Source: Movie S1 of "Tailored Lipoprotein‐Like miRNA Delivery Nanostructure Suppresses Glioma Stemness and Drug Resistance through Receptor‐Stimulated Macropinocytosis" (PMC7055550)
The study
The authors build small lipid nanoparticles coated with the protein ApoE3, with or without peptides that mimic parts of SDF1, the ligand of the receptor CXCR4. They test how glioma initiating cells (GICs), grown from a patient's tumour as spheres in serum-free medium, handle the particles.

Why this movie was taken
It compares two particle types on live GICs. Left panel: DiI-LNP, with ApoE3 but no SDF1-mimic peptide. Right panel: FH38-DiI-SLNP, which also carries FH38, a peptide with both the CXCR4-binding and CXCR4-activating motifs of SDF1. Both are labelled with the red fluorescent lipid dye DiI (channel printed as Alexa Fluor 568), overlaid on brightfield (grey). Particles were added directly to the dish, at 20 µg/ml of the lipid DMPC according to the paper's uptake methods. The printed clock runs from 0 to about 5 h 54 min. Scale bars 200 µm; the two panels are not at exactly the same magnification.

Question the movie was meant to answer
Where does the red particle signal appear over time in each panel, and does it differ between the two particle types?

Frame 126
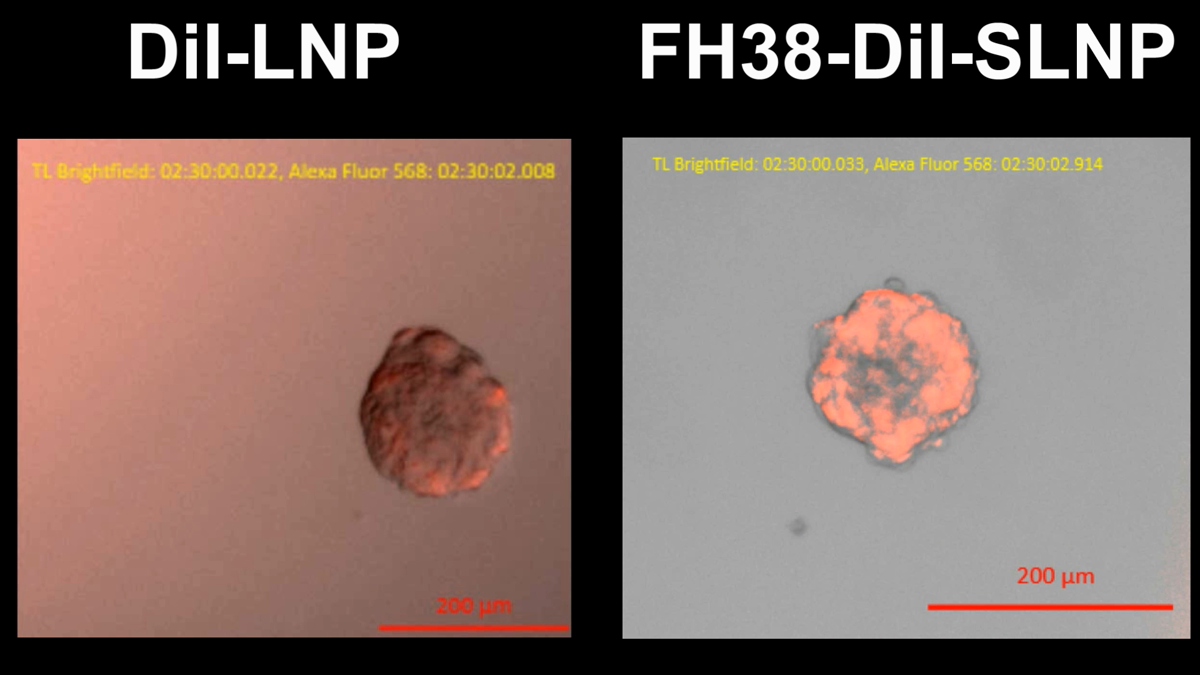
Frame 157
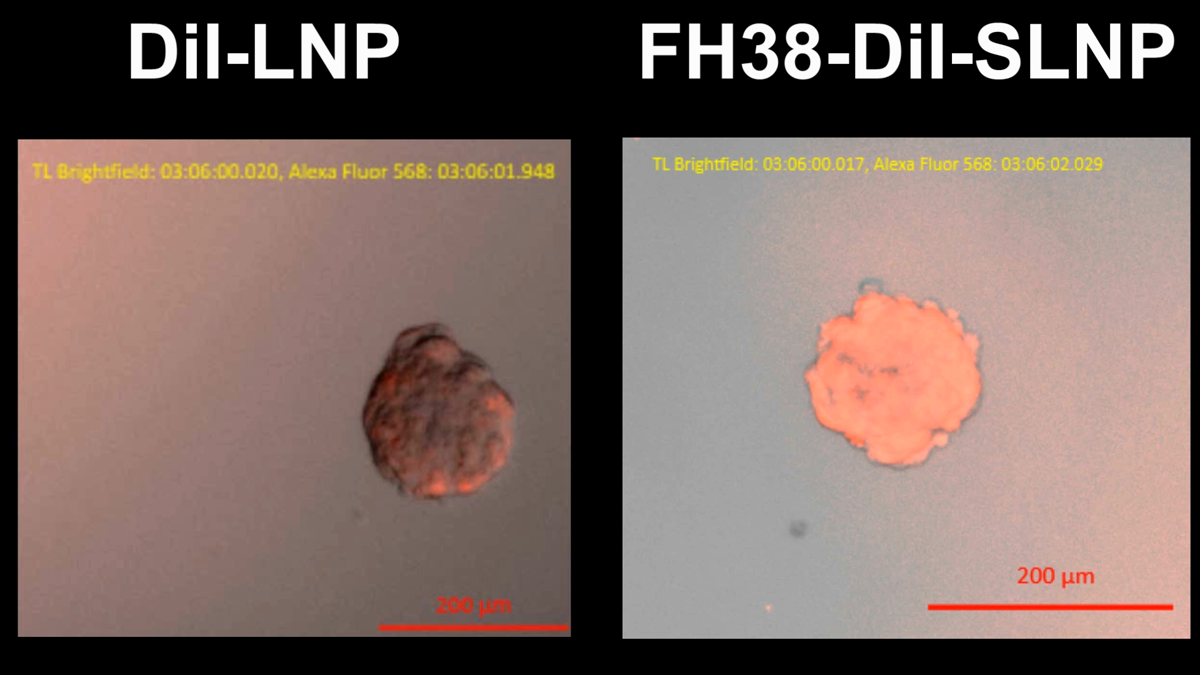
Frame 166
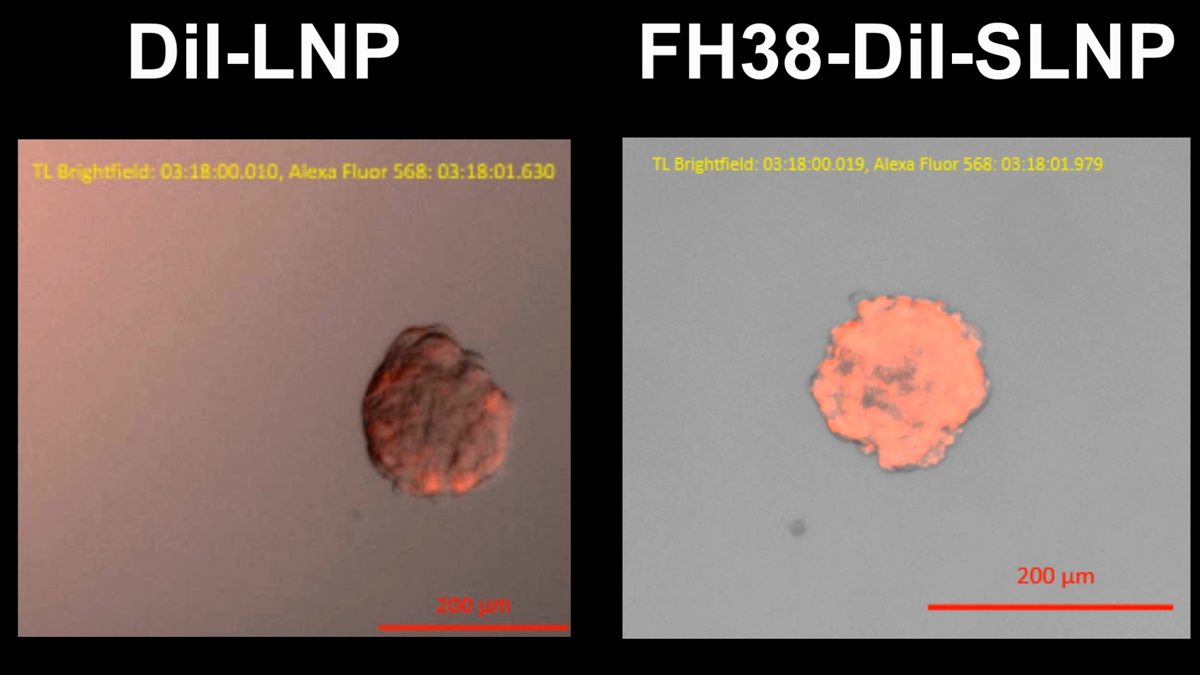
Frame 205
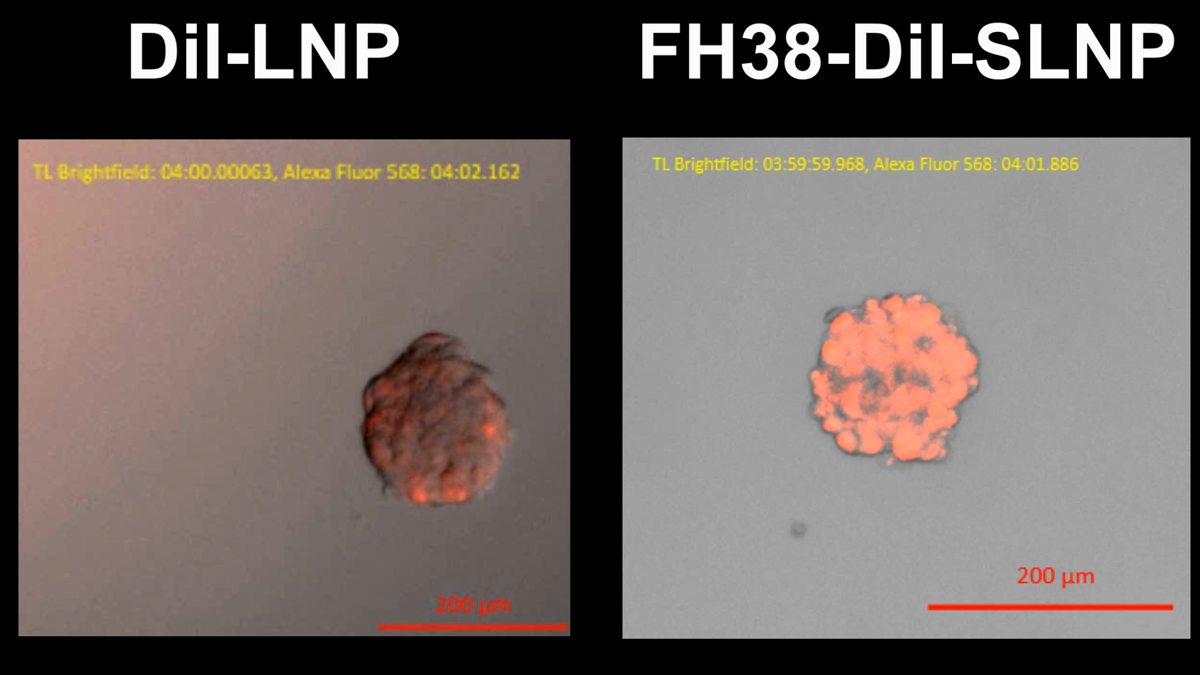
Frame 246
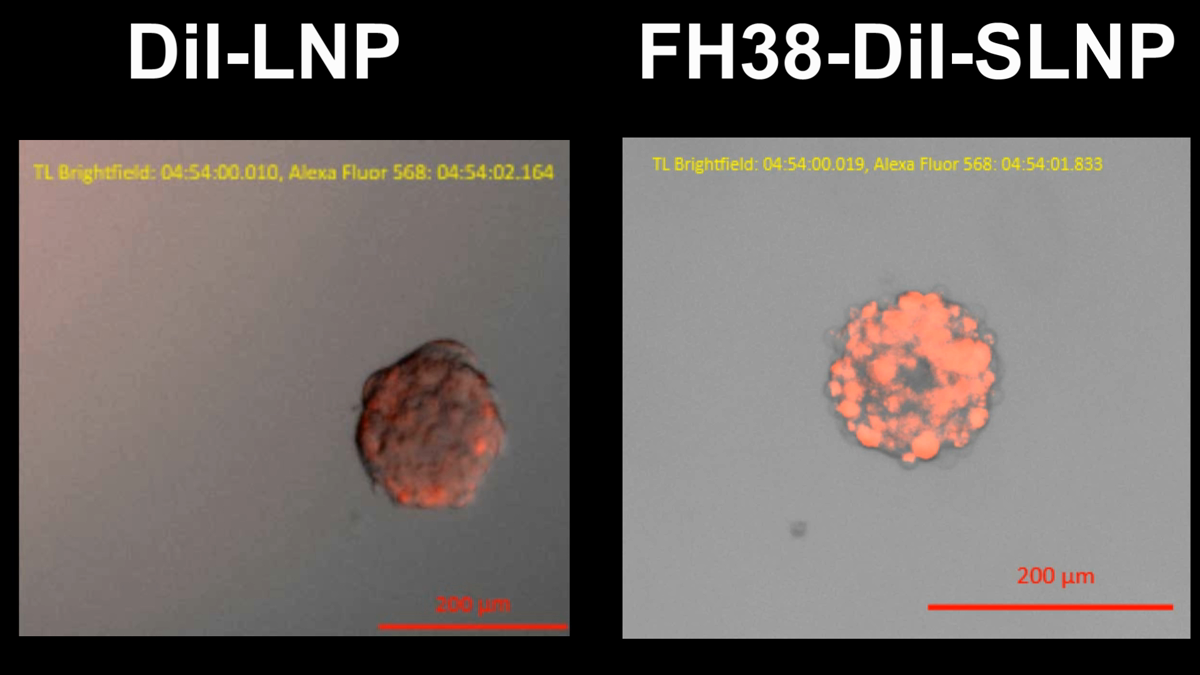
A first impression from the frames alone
A smooth compact sphere becomes a cobblestone of rounded, strongly labelled cell-sized units. Frames: until about 2 h the outline is mostly smooth, with a few broad bulges and a continuous label zone. From about 2 h 30 min, and clearly by 4 h, the rim is scalloped and the label resolves into rounded patches separated by DiI-poor channels, most isolated near 5 h. The sphere does not break up. Inference: outer cells may be rounding up and loosening junctions (decompaction), through CXCR4-driven contractility, lipid load, illumination stress or early toxicity. The DiI-LNP sphere shows no equally clear change, but its contrast and magnification differ. If real, the particle changes tissue cohesion, which would also alter particle access. A harsher display could exaggerate the patchiness, but the brightfield outline is scalloped too.

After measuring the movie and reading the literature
Treated tumour sphere's smooth surface becomes knobbly
In the one glioma sphere filmed with the targeted particles, the outline turned from smooth to knobbly between about one and three hours and stayed knobbly, but there is no usable control, so the film cannot say whether the particles, the light or normal behaviour caused it.

Limits first. This is one sphere per condition in one movie. There is no untreated sphere, receptor block, empty particle, death stain or junction marker, and the LNP panel could not be measured reliably. The cause cannot be decided here.

What is seen. The sphere given FH38 particles changes its surface. In the blue channel, which carries little of the red dye, the outline is nearly smooth, then shows a few broad translucent bulges by about 36 min, and small round buds from about 2 h. Roughness at 12-38 um wavelength rises from 0.77 to about 1.8-2.1% of the radius, and 19 of 19 time points after 4 h exceed every time point of the first hour. Blurring later frames to match the poorer sharpness of the first hour leaves about a twofold rise, so focus is not the explanation. Against a slow, continuing process, fixed thresholds show a step by 2-3 h and a plateau.

What needs correcting. The buds at the edge, median 11.5 um and so near the size of a dispersed cell in Fig S8, are mostly pale: 18 of 21 fits have almost no visible dye in their outer half. The labelled rounded lobes lie just inside. The red patchiness is unreliable because about half the labelled pixels are saturated and the display scale jumps.

What it may mean. Surface cells rounding up or blebbing is the likeliest reading. Light and load stress, ordinary sphere behaviour and CXCR4 signalling all remain open. Ordinary behaviour is a serious rival: fixed spheres in Fig 2b have rounded rim cells in 5 of 5 conditions, including plain LNP and an FH38 complex that hardly enters cells. By eye the LNP sphere lacks round buds, but its measured roughness was not lower.

The paper. The text uses the movie only for uptake, and none of Figs 2, 4 or S2-S9 plots outline over time. Fig S9 shows grape-like clusters at 24 h with 3 of 3 peptide-bearing miR34a particles plus temozolomide, credited to the drugs; no empty-particle arm is shown.

Literature. Dye-and-light shedding of peripheral glioma cells and blebbing mutant-KRAS spheroids are known relatives. What is left as new is an early, drug-free surface change in one sphere: a modest lead.

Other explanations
1. Normal surface dynamics of these spheres, about 30%. For: one sphere; in Fig 2b rounded rim cells appear in 5 of 5 conditions, including LNP and FH38-SLNC, one fixed sphere each; the LNP sphere also reshapes and its arc roughness is not lower late on. Against: the step is clear in time and all round the rim.
2. CXCR4-driven rounding or loosening (first reader's lead idea), about 20%. For: FH38 has the activating motif; in Fig 2e the CXCR4-knockdown FH38 sphere looks compact; SDF-1/CXCR4 is linked to Rho/ROCK (abstract). Against: Fig 2e is one sphere, other knockdown spheres there have irregular rims, and Fig 2b shows rounded rim cells without FH38 or with almost no uptake. No blocker was filmed.
3. Methuosis-like swelling, below 5%. Known in glioblastoma (abstracts). Against: pale spheres lie on the outside; no clear internal vacuoles.
Separate from cause: focus, display or rotation explaining the outline, about 5% (argued against by); display is a major part of the red patchiness.

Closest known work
Nearest: PMC7055550 itself (opened). Fig S9 shows a more extreme end state in the same cells at 24 h with miR34a-SLNP plus TMZ. Left as new: the surface change appears in hours in one live sphere given particles with no drug named.
PMC9495824 (opened): U87MG spheroids with hypericin plus light change shape and shed peripheral cells. Same: fluorescent load and light affect a glioma spheroid's outer layer. Differs: true photosensitiser, deliberate light doses, 24 h.
PMC12784968 (opened): KRAS-G12V endothelial spheroids form surface blebs while controls stay smooth. Same: live smooth-to-blebbing spheroids. Differs: cell type, genetic cause, extended culture.
PMC3765790 (opened): CXCR4 knockdown lowers sphere number and size in rat glioma stem-like cells; no acute ligand-induced rounding in the passages read.
Not opened (abstracts only): PMC4329815, PMC6335761 (methuosis); PMC2657827 (SDF-1, CXCR4, Rho/ROCK).
Nine literature queries in all returned no report of a CXCR4-targeted particle acutely roughening a glioma sphere; absence from a title/abstract search is weak evidence.

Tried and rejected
Hough circles for bud size: locked to the smallest radius early and late, failed its own control. Edge-arc comparison of panels: dominated by debris, spikes and side-lighting; does not show LNP smoother. First gradient segmentation failed on some frames, replaced in a check. Red patch count: rejected for saturation and changing display scale. Earlier reading of a near-monotonic rise through 6 h: rejected, because fixed thresholds give a plateau after 2 h.

